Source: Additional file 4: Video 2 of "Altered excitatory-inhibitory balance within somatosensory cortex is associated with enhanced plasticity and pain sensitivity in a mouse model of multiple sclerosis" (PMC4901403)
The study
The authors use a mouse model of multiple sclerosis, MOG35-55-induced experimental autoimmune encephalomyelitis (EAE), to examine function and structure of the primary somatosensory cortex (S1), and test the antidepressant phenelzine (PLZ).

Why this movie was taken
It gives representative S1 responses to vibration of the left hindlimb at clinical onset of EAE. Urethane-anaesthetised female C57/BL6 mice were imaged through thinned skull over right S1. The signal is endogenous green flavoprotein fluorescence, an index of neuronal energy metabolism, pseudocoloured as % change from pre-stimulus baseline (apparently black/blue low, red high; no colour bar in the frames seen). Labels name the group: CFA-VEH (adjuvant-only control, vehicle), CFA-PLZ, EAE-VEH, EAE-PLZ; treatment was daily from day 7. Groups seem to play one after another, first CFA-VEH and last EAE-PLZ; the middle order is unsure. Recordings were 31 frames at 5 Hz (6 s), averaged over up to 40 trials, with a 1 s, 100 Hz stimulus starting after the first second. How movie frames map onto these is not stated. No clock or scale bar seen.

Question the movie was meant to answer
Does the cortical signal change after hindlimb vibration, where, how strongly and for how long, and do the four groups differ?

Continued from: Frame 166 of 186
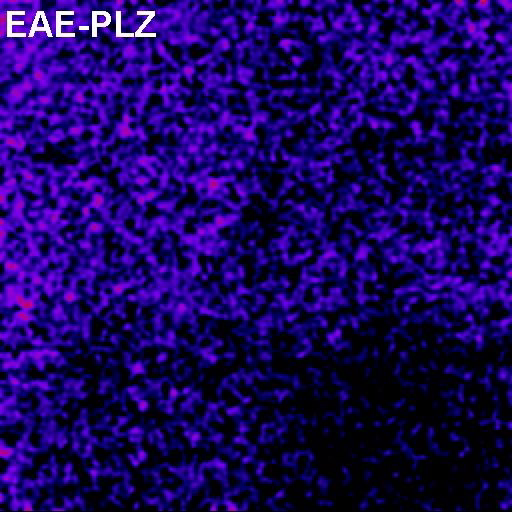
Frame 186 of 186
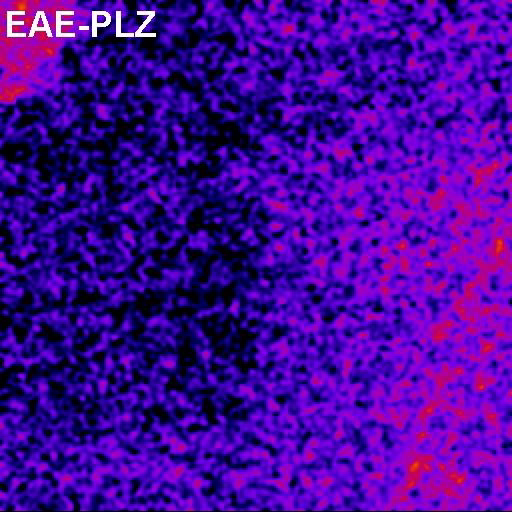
The hindlimb cortex of the phenelzine-treated EAE mouse repeats its brief oxidative burst, then a local undershoot, from the same recording. The core emerges at frame 168, is strongest with a broad surround at frame 169, is weaker at 171 and gone by 173, so its rise and fall are graded over successive time points. The deficit first lies mainly on the flank, but by 179 it has narrowed to the former core. This suggests local flavoprotein re-reduction and blood absorption, although the low flank predates the burst.

By 186 low signal covers the former core and the side next to it, while the outer margin has declined to about half its height but remains raised, so recovery is incomplete. The margin's slow rise without a focal core probably reflects blood-volume or brightness drift. An EAE mouse in the authors' pre-symptomatic movie shows a similar late rise on the same side, so phenelzine need not cause it.

Overall, the EAE-VEH response was stronger and more persistent than the EAE-PLZ example. Phenelzine restoring inhibition would fit, but vascular or mitochondrial effects remain possible, and one recording per group cannot establish a group difference.

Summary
Hindlimb vibration excites mechanoreceptors whose signals reach right S1 through the dorsal columns and thalamus. Synaptic activity there raises ATP demand, and mitochondrial flavoproteins become oxidised and fluoresce. Later re-reduction and blood absorption probably pull the signal below baseline.

Each mouse contributes one recording, played twice; repeated time points are identical. The frame count fits 31 time points per recording with every fourth left out across the movie, so one time point is probably 0.2 s and the two passes together fill the gaps. Each baseline is the average of the first three or four time points.

A hindlimb core is first visible at the fifth time point in CFA-VEH (frame 4), CFA-PLZ (51) and EAE-VEH (97), and distinct at the sixth in EAE-PLZ (168). It stays above half its peak for about 1 s in both controls, 2 s in EAE-VEH and 0.6 s in EAE-PLZ. CFA-VEH then dips and is back near baseline by 22 to 24. CFA-PLZ is still low at 70, EAE-VEH still raised at 117, and EAE-PLZ low in the core at 163.

Reduced inhibition in EAE, partly restored by phenelzine, could explain this pattern, but inhibition was not measured.

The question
The movie answers partly. All four examples respond in one main core, presumably hindlimb S1, with a weaker surround. EAE-VEH is the strongest, widest and longest: its core fills the display scale at frames 100 to 103, so its peak is underestimated, yet it is already more than twice either control. Its focal core has nearly merged with its surround by 109; what persists to 117 is a broad plateau at about a third of the peak. CFA-VEH and CFA-PLZ peak alike and last alike. EAE-PLZ is smaller and briefer than EAE-VEH; it also looks smaller than the controls, partly because its signal was sliding down before the response.

These are single trial-averaged examples with camera-offset edges and field-wide drift, and the scale cuts off deep undershoots. They show differences between examples, not group effects, and cannot identify the mechanism.

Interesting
EAE-VEH shows no undershoot over hindlimb S1 by frame 117, unlike the other examples. Neurons may remain active, mitochondria may re-reduce slowly, or blood volume may rise less. It is not a fixed feature of EAE: in the authors' pre-symptomatic movie, an EAE mouse with an even larger burst falls to the bottom of the scale within its recording. I am sure of the absence here, unsure of the cause. Longer recordings combining calcium imaging with haemoglobin reflectance could separate these.

A separate focus beyond a dim strip rises and falls with the core in EAE-VEH (frames 122 to 126). CFA-VEH has a weaker zone in a similar place (frame 30), so EAE may enlarge a normal coactivation, not create one. It could be a connected cortical area, or one response divided by a vessel. Confidence is good for the focus and low for its identity. Vessel maps, electrode recordings and silencing of S1 would test it.

EAE-PLZ slides downward within its own baseline, with a low flank before its response (143), and a raised outer margin late (157, 186). A similar late margin appears in the pre-symptomatic EAE mouse, so phenelzine is not needed for it. Blood-volume or spontaneous cortical fluctuations are possible, but so are lamp drift and camera offsets. Confidence in biology is low; interleaved unstimulated trials and a fluorescent reference slide would help.

